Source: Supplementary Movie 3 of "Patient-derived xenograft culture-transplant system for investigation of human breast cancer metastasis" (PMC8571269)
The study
The authors take human breast tumors that are maintained in mice (patient-derived xenografts, PDX), dissociate them to single cells, and test 3D culture conditions in which the cells could be kept, engineered with lentivirus and transplanted back into mice to study metastasis.

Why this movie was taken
It is one of three time-lapse movies (1-3, sharing one description) of cells in the condition called MAT-E: Matrigel mixed 1:1 with EpiCult medium. The cells are HCI010, a basal-like, ER-negative, PR-negative, Her2-negative PDX model. Filming is at day 7 after seeding and covers 48 hours; with about 170 frames, that would be roughly 17 min per frame if the file spans the whole period (interval not stated). Single panel, transmitted light, with no fluorescent marker and no drug treatment described. No clock is visible in the first and last frames; the supplement gives a 100 µm scale bar, but none is visible in those two frames. How this field differs from movies 1 and 2 is not stated.

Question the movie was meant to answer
How do the PDX cells and any multicellular structures behave over time in this culture condition?

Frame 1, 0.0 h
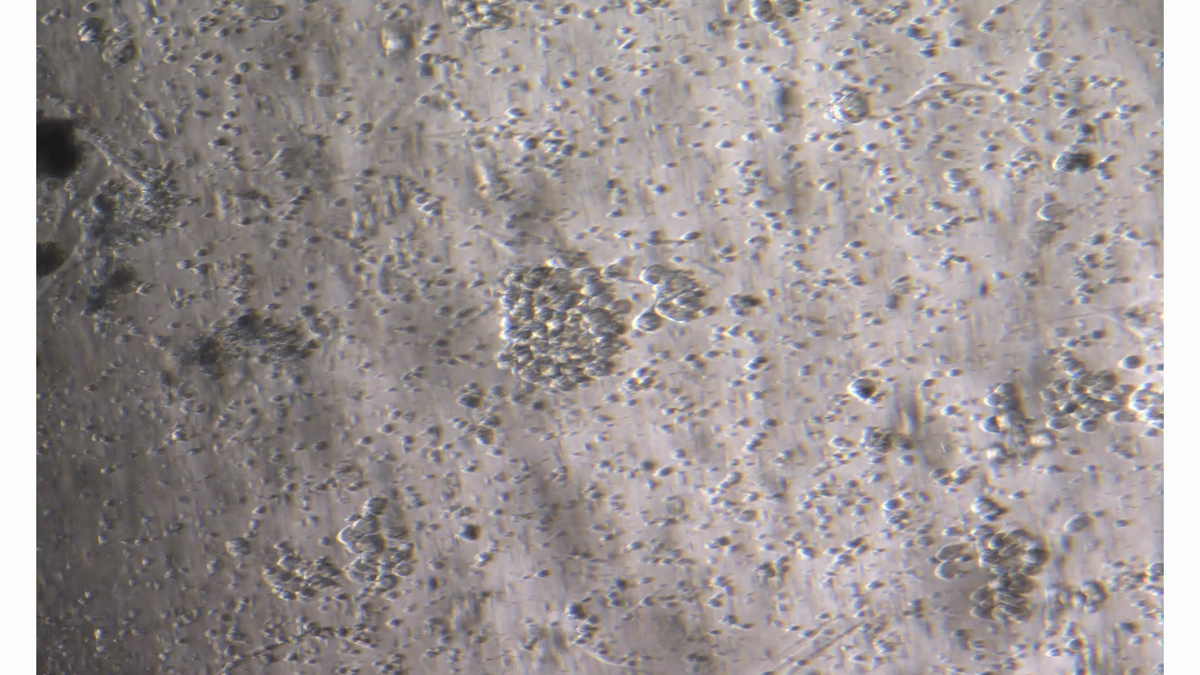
Seven days after dissociation, these basal-like breast tumor cells sit in Matrigel at mixed stages: some are in multicellular clusters while many small round bodies remain single. Matrigel supplies laminin and collagen IV, which epithelial cells bind through integrins, and EpiCult supplies nutrients. In other 3D cultures, carcinoma cells build clusters by dividing in place, by migrating together and adhering through cadherins, or both, and a single frame cannot separate these routes.

The largest cluster, near the center, holds many dozens of cells. Each keeps a rounded outline and the border is knobbly, like a bunch of grapes, with no visible lumen or smooth compacted edge. That suggests cell-cell adhesion too weak to flatten neighbors together. In a panel of breast cancer lines, the grape-like form went mainly with ERBB2 amplification and the invasive stellate form with triple-negative lines (PMC2829039), so this Her2-negative model does not follow that simple rule. A smaller group of larger round cells lies just beside it, two neighboring groups sit at lower left, and looser groups lie elsewhere. Many of the smallest scattered bodies are probably dead cells or fragments left from dissociation, though without a viability marker this is a guess. A few long, thin processes also cross the gel; they could belong to invasive tumor cells or carried-over mouse fibroblasts.

The next 48 hours will test whether clusters grow, merge, shed cells or invade, and whether the single cells are alive and motile.

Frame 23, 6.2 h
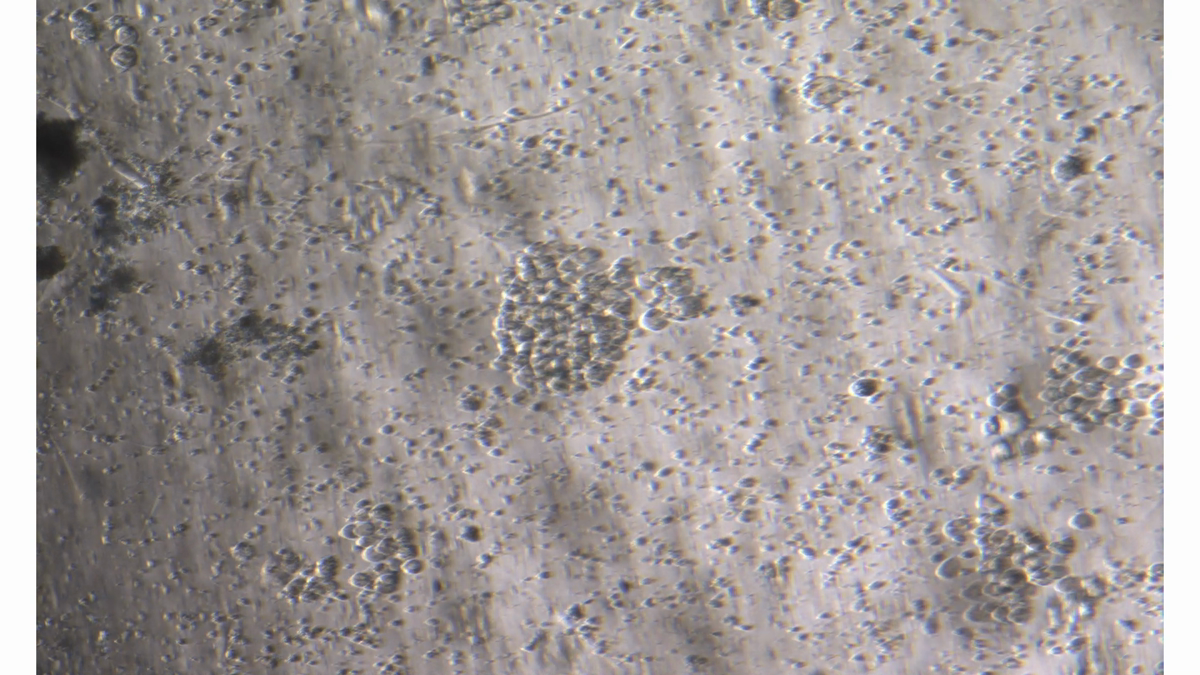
The tumor clusters behave as living, fluid assemblies: cells in the central cluster keep changing neighbors, and its angular outline becomes rounder and somewhat broader, mostly by about 3 h. That is fast for proliferation alone, so cells sliding past one another or moving into the focal plane probably contribute, and no division can be clearly resolved. Actomyosin-driven movement with weak, constantly remade cell-cell contacts would explain this mixing without dispersal, and fits the grape-like texture. The adjacent small group packs closer to the main cluster, narrowing the gap, but fusion is not established. The lower-right group, by contrast, rearranges into a looser, wider collection.

Most small scattered bodies barely move, so the gel is stable and the cluster changes are not drift. Their stillness fits dead or quiescent cells. The thin processes are dynamic: some fade near the edges while a long one appears above the central cluster, suggesting motile spindle cells, whose tumor or mouse origin remains unknown.

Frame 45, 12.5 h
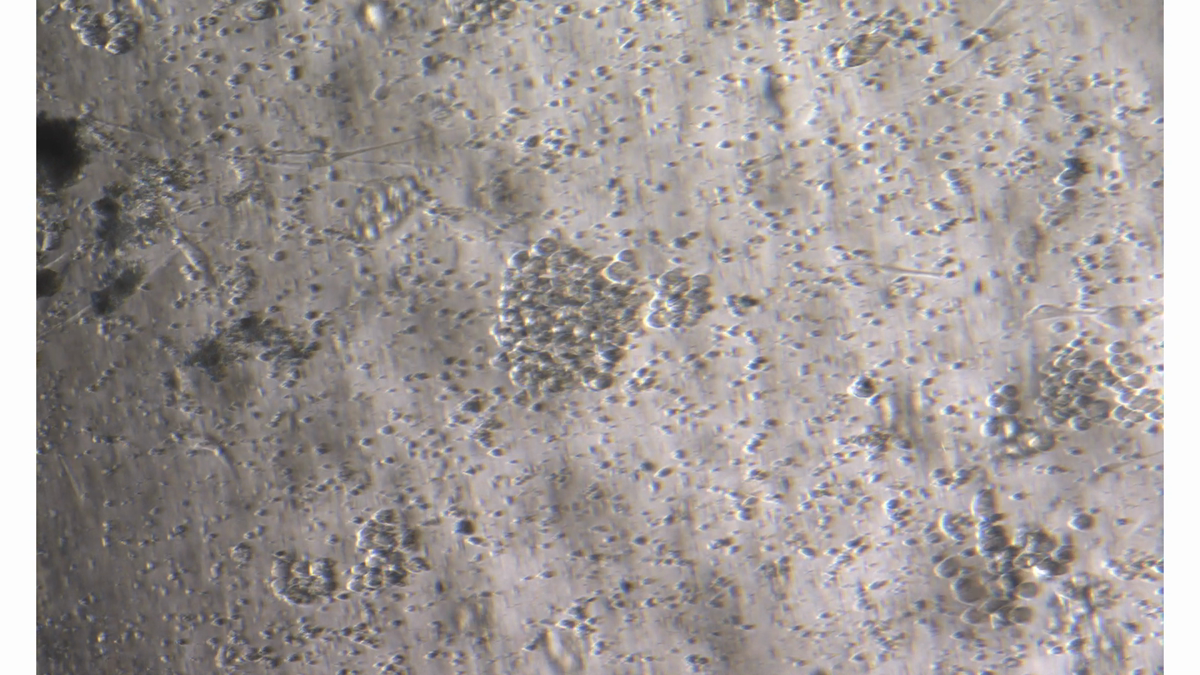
The tumor clusters keep remodeling without clear net growth in this interval. The central cluster covers nearly the same area at 7 and 12 h while cells within and along its border keep shifting, and a large rounded cell now bulges from the edge facing its small neighbor. A steady size with moving cells fits rearrangement better than rapid proliferation here. The small neighboring group draws into a tighter ball but does not fuse; contact between the two comes and goes, so the earlier narrowing was not yet a step toward merging.

At lower left, the two groups that were already separate at the start stay separate, while cells within each change places and the outer one becomes somewhat more compact by 12.5 h, probably through cell crawling, cadherin adhesion and cortical actomyosin tension. The lower-right group stays loose with large round cells, so compaction is local.

Spindle cells are the most mobile. The one above the central cluster moves leftward with its long process, apparently without pulling tumor cells along. A branched cell above the right-hand cluster has held long processes since about 8 h and spreads there at 12.5 h. Their elongated, protrusive migration resembles fibroblasts, but mesenchymal-like tumor cells remain possible.

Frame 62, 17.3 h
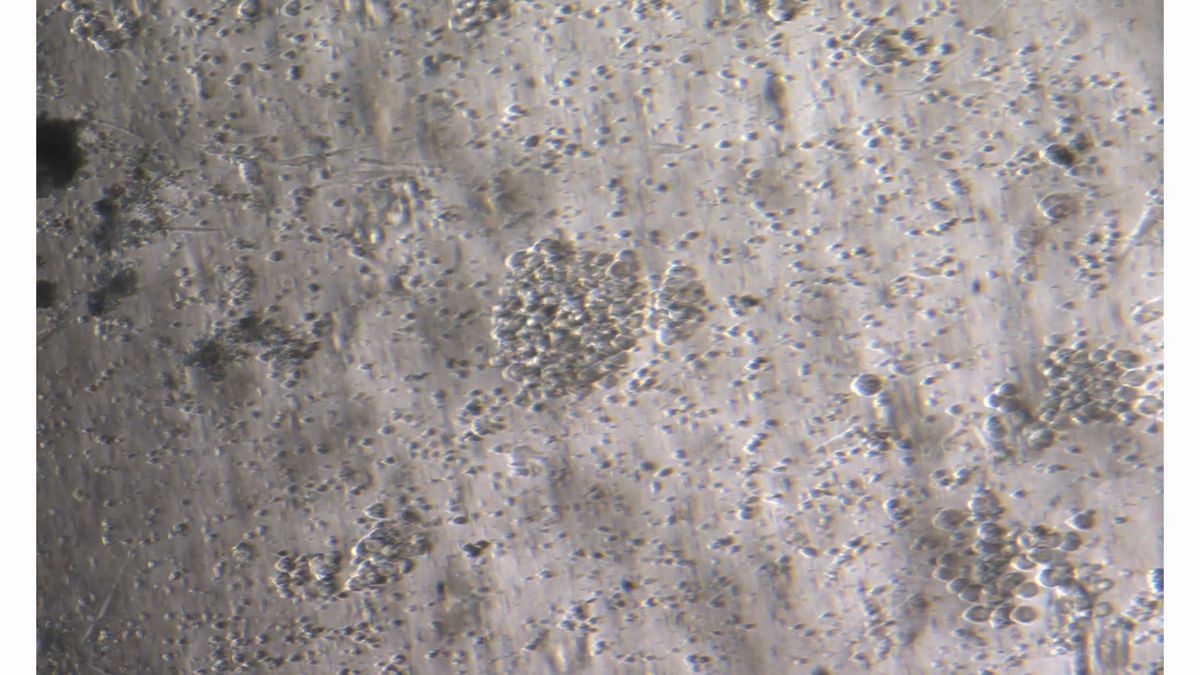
The spindle cells migrate through the matrix while the tumor cells exchange places locally, two kinds of motility side by side. The branched cell above the right-hand cluster sends a long process toward the center by about 13-14 h. Its body follows, its leading end bends down toward the cluster's flanking cells at 16.5 h, and by 17.3 h it has faded, probably by leaving the focal plane. It visibly drags no tumor cells with it, so any adhesion between them is weak or brief. Leading-process extension followed by body movement is typical of mesenchymal migration, in fibroblasts or mesenchymal-like tumor cells.

The largest change is at lower right. From about 12.5 to 17 h the area occupied by moving cells there grows by roughly half, as more large, round cells appear along the group's edges. Spreading, recruitment, cells rising into focus or division could each contribute. The right-hand cluster gathers into a rounder, more even mass. The two lower-left clumps meet briefly but still show a narrow gap at 17.3 h. The central cluster broadens by about 7%, and a boundary with its small neighbor remains.

An isolated cell turns angular and uneven at about 12-13 h, then rounder and larger. This shows it is active; it could be swelling, mitotic rounding or a focus shift, and it does not divide here.

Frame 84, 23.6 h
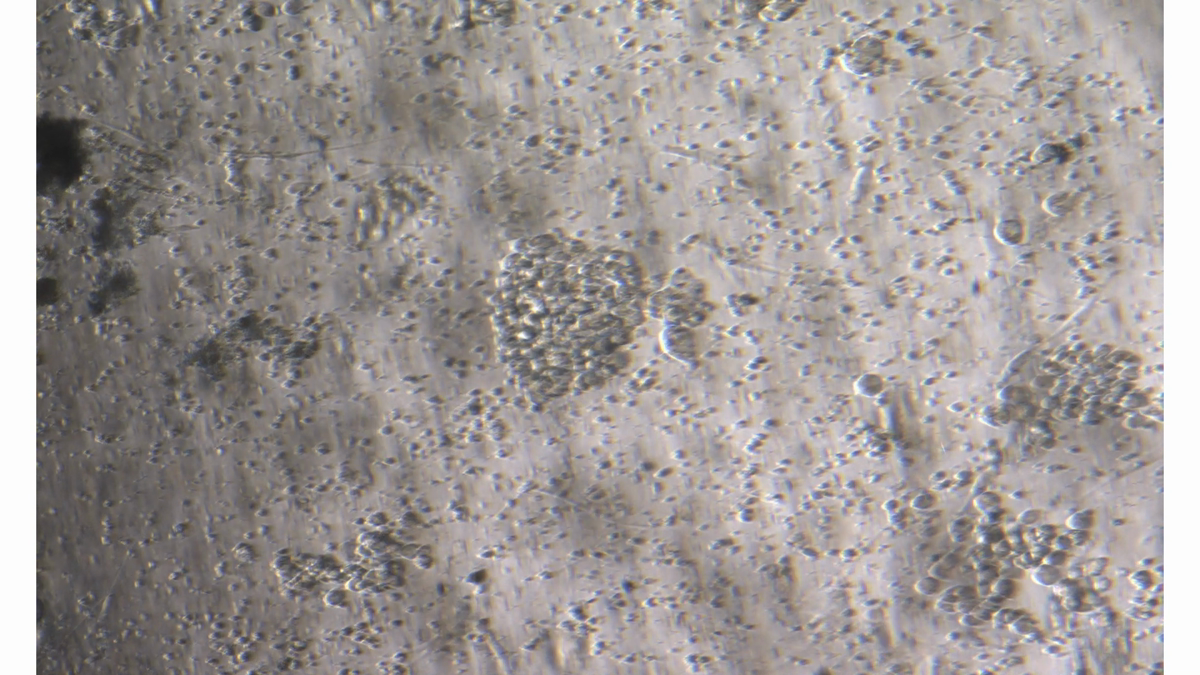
A tumor cell in the lower-right group probably divides. A large, smooth, rounded cell sits at its edge from about 15 h; between 18.2 and 18.5 h, one frame interval, its outline breaks into several bodies, and by 19.3-19.9 h two round cells of similar size lie side by side before moving apart. Rounding, abrupt splitting and two similar products fit mitosis, though without a nuclear marker an overlapping neighbor cannot be excluded. It is the first sign that proliferation may contribute here.

The central cluster also broadens further, to about 30% above its starting area, while its cells keep trading places. A curved, spindle-like cell appears at its top at about 20.4 h and has left by 22.4 h, so contact is brief.

The small neighbor changes shape: from about 19 h a thin cell stretches out from its lower edge, away from the central cluster, and by 21-24 h a large, bright-edged cell fills this position. It stays attached, so it is more likely part of the group than a spindle cell passing along it.

The right-hand cluster broadens as flanking cells join it. Near the upper right edge, a group that was compact at the start and then loosened tightens into a ball again. The lower-left clumps now touch. The isolated round cell remains single, making mitotic rounding unlikely there unless it is arrested.

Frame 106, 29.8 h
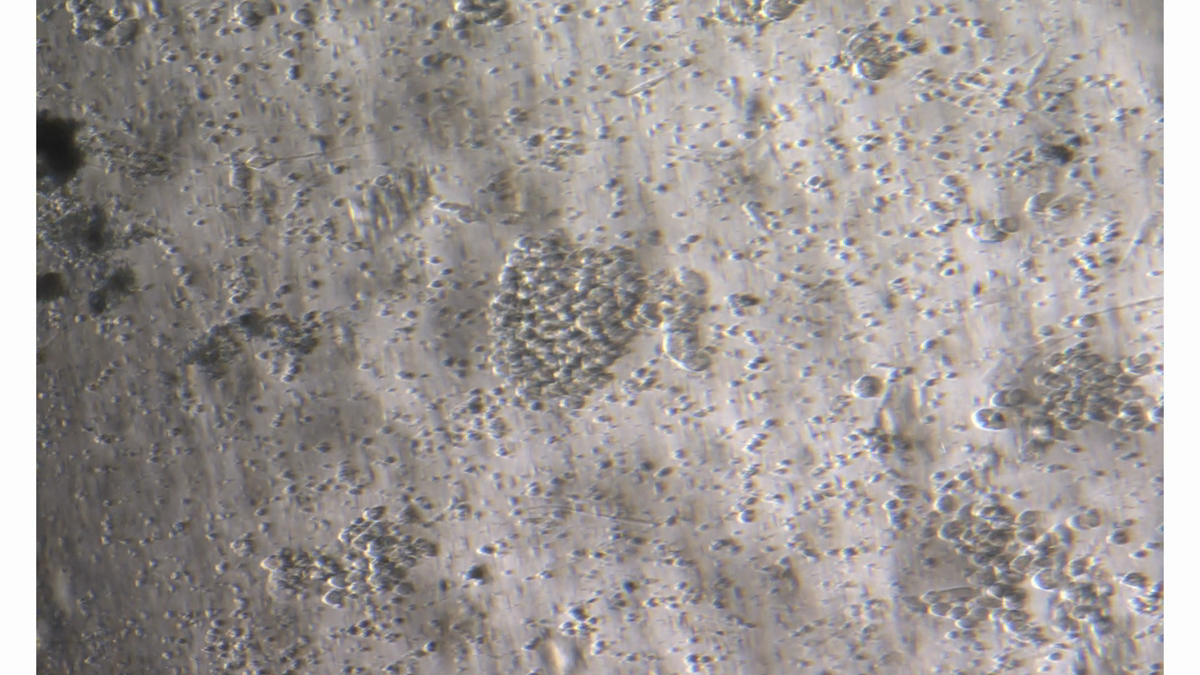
A spindle cell uses the central tumor cluster as a temporary foothold and then leaves it. A low body is visible at the cluster's top edge by about 25 h, bulges out at 27.0-27.3 h, stretches into a thin, curved cell by 27.5-27.8 h, shortens and stretches again by 28.7 h with its tail still at the edge, and is detached and rounded by 29.3 h. At 29.8 h it is elongated again, pointing toward the blurred group at upper left. Repeated stretching and shortening with final rear release fits mesenchymal migration, probably powered by actin at the front and myosin contraction behind. It could have arisen inside the cluster or arrived from another depth, so this is not proof of a tumor cell escaping. No neighbors follow it.

The central cluster's area stays nearly level while its cells shuffle. Contact with the small neighbor, intermittent before, now persists: from about 24 h cells of both groups meet in the gap. The neighbor's lower arm also changes, as a round cell becomes distinct at its tip by 27 h while the bright-edged part remains.

Above the right-hand cluster, a single large round cell meets a small round body at 27.0 h and within about 20 min is replaced by several bodies. This could be division, fragmentation or overlap of neighbors. The lower-left clumps now look like one irregular mass.

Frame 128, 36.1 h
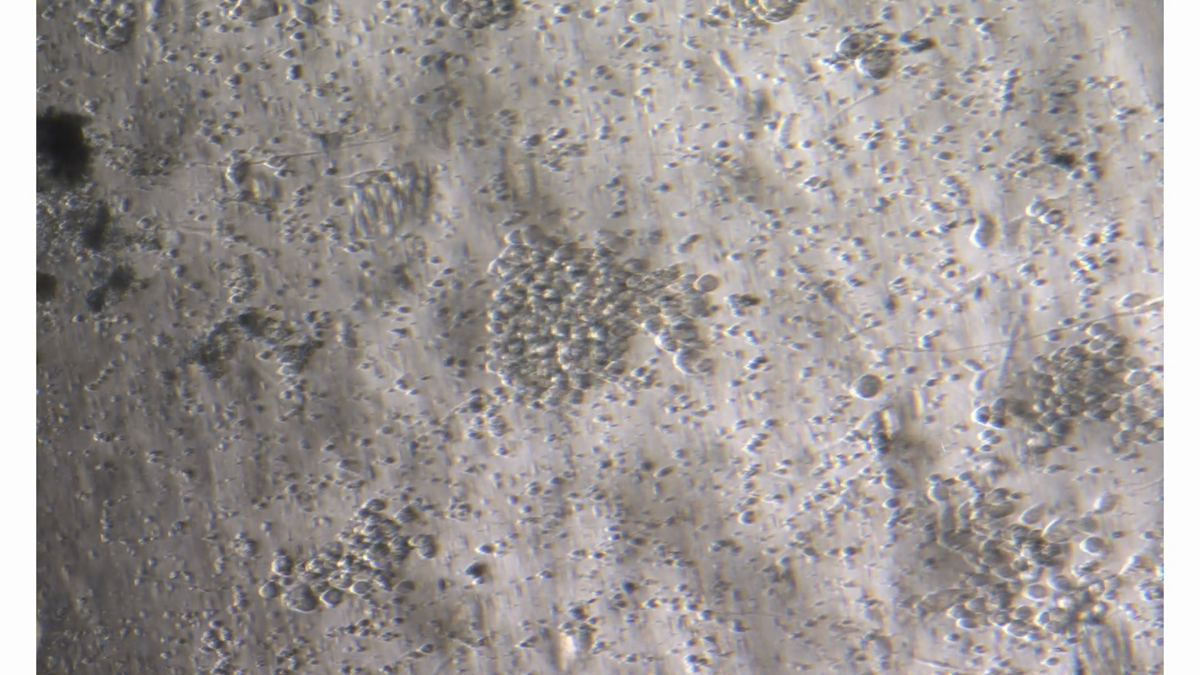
The central tumor cluster and its small neighbor strengthen the contact they have kept since about 24 h. At 30-31 h several rounded cells already occupy the gap; at 31.5-32.7 h thin, stretched cells span its upper part; by 34-36 h small rounded cells fill that part while the lower side stays open. Lasting contact and cells strung across the gap suggest tumor cells crawled in and adhered, probably through cadherins, and that the junction bears some tension. Overlap in depth remains possible, and the two have not rounded into one. The neighbor's lower arm now carries several cells. The main cluster's own area grows only a few percent.

The spindle cell does not return to the cluster. It steps back partway at 30.4-31.0 h without touching the edge, rounds up between cluster and upper-left group at 31.5-32.1 h, then becomes slender and points at that group at 32.4-32.9 h before blurring out of focus at its border by about 33.5 h. Such reversals and shape changes within an hour or two are typical of exploratory migration.

The lower-left mass stays an irregular chain with large round cells at its end, and gaps still open within it, as at 34 h, so joining there has not yet led to compaction. The isolated round cell still has not divided.

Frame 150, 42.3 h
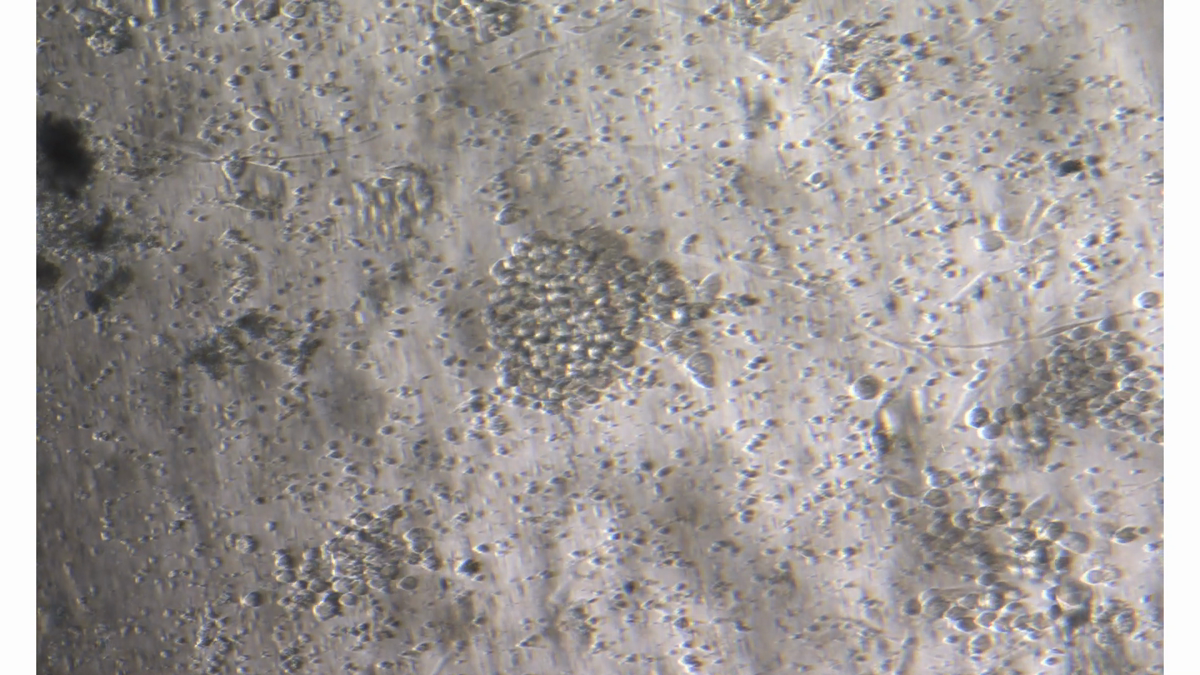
The central tumor cluster now appears to be taking in much of its small neighbor, strengthening the case for true linking. From about 37 to 40 h the bridge widens into a wedge of cells joining the two. By 42.3 h the upper side has filled out and the joined mass is rounder, while a few cells, one elongated, still trail from its lower side. Rounding after contact suggests cadherin adhesion and cortical tension overcoming the weak cohesion seen earlier, although some cells may overlap in depth. The pair together covers about 10% more area than at 36 h. Cells filling the gap explain some of this, but merging existing cells adds none by itself, so some division or arrival from other depths is possible.

Spindle cells still use clusters as surfaces: a rounded cell sits on top of the blurred upper-left group at 38.3 h, a flat, slender one lies along it at 40.3-41.5 h, and it is less distinct by 42.3 h. A long process still runs along the top of the right-hand cluster, much as it has since about 31 h. Slender cells appear near the upper-right group, which looks looser than before. Compaction is therefore reversible. The lower-right group stays loose, and the isolated round cell remains undivided.

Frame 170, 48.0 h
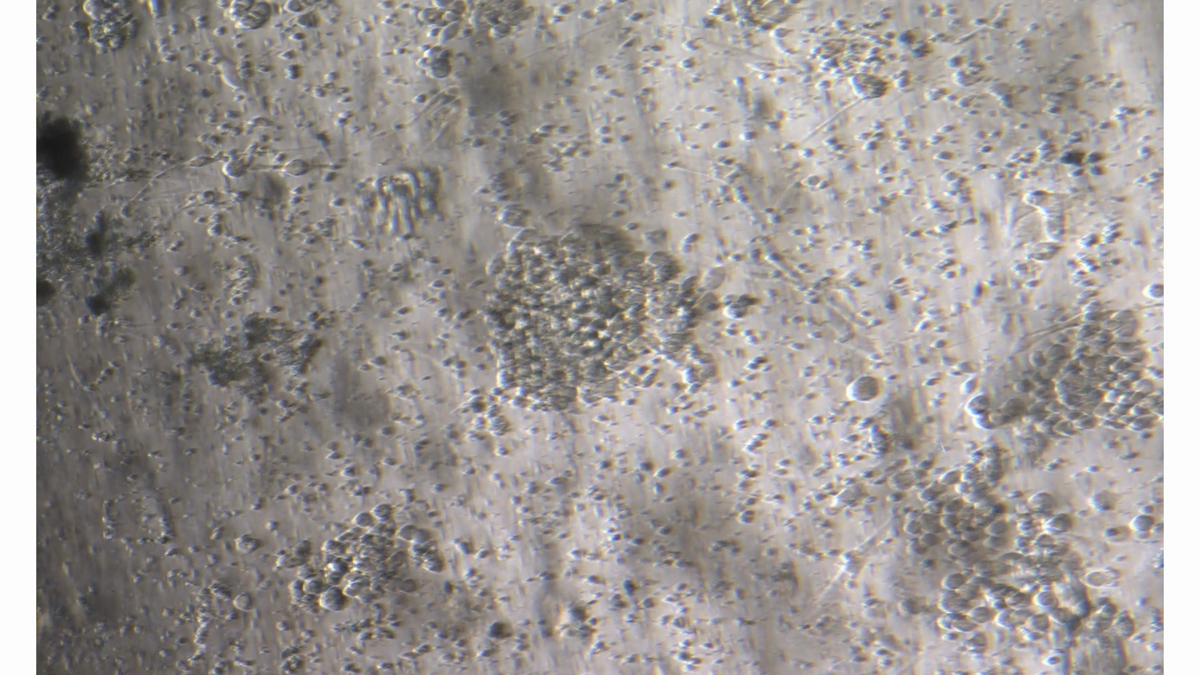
The tumor cells finish much of the merger: the small neighbor is now a broad lobe of the central cluster. Its lower tail persists: by 44.3-44.6 h a round cell stands apart from a bright, elongated strand, then settles against it again by 46 h, and the strand thickens and shortens by 48 h without reaching the main mass. A shallow cleft, still visible at 47.1 h, suggests cohesion strong enough to hold the masses together but not yet to erase their boundary. Cells within keep shuffling.

Aggregation also advances elsewhere. The lower-left chain draws into a rounder group, so compaction there was only delayed, and part of the lower-right group gathers into a denser core.

Spindle cells remain exploratory: one lies along the upper-left group to about 46 h, then moves off to its left as a rounded body with thin processes, still in view at 48 h. Several slender cells collect between the central and right-hand clusters. Their origin is unresolved.

The isolated round cell never divides. Over 48 hours, this culture shows live, motile cells and cluster assembly, and its clusters end larger: the central one, apart from most of the absorbed lobe, by roughly 40%. Proliferation is likely but not counted; tumor-cell invasion remains unproven.

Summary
These basal-like breast tumor cells assemble as fluid, loosely cohesive clusters in Matrigel that enlarge over 48 h. Cells exchange neighbors while remaining together, probably through actomyosin-driven movement and weak, remade cadherin contacts. The central cluster rounds early, holds its size from about 7 to 12 h, then broadens in steps, to about 30% above its starting area by 24 h and roughly 40% by 48 h, not counting most of the neighbor it absorbs. That neighbor tightens by 12.5 h, touches it intermittently, stays in contact from about 24 h, is bridged by stretched cells at 31.5-32.7 h, and becomes a broad lobe by 48 h, with a shallow cleft visible at 47.1 h. Two lower-left clumps, separate from the start, touch from about 19 h, join loosely by 36 h and round up by 48 h. The right-hand cluster gathers its flanking cells and grows, while the lower-right group expands sharply from about 12.5 h and partly condenses late.

Spindle cells of unknown origin extend processes, contact clusters and leave, notably at 25-29.3 h, without visibly pulling tumor cells away. Most small bodies barely move, consistent with dead or quiescent cells.

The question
The movie answers most of it. This culture holds live, motile cells, and multicellular structures persist, rearrange, aggregate and enlarge. The best evidence is the central pair at 12.5, 36.1 and 48.0 h. Proliferation is likely: the central cluster broadens before its neighbor is absorbed, and a rounded cell at lower right gives way to two similar cells at 18.2-19.9 h. Recruitment, flattening or depth changes could still contribute, and divisions inside clusters cannot be counted. Invasion by tumor cells is not shown, because the spindle cells' identity is unknown. Viability, lumen formation and metastatic capacity cannot be judged.

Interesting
First, clusters fuse slowly and incompletely (24-48 h). This could reflect tissue that is fluid inside but has low surface tension, and it could make clusters polyclonal. Merger is likely, though overlap in depth is possible. Mixing two fluorescently labeled populations, with confocal imaging and E- or P-cadherin blockade, would test it.

Second, spindle cells repeatedly visit cluster surfaces (20.4, 25-28.7, 40.3-46 h). They could be mouse fibroblasts sensing tumor signals or mesenchymal-like tumor cells. The contact is fairly certain, attraction and origin are not. Human- and mouse-specific markers, vimentin staining and tracking against random encounters would help.

Third, large round cells have different fates. One probably divides (18.2-19.9 h), one breaks abruptly into several bodies (27.0-27.3 h), which could be division, fragmentation or overlap, and an isolated one rounds up and enlarges at about 13-17 h yet never divides. The last could be swelling, arrested or polyploid. Viability dye, a nuclear H2B reporter and EdU would distinguish these.

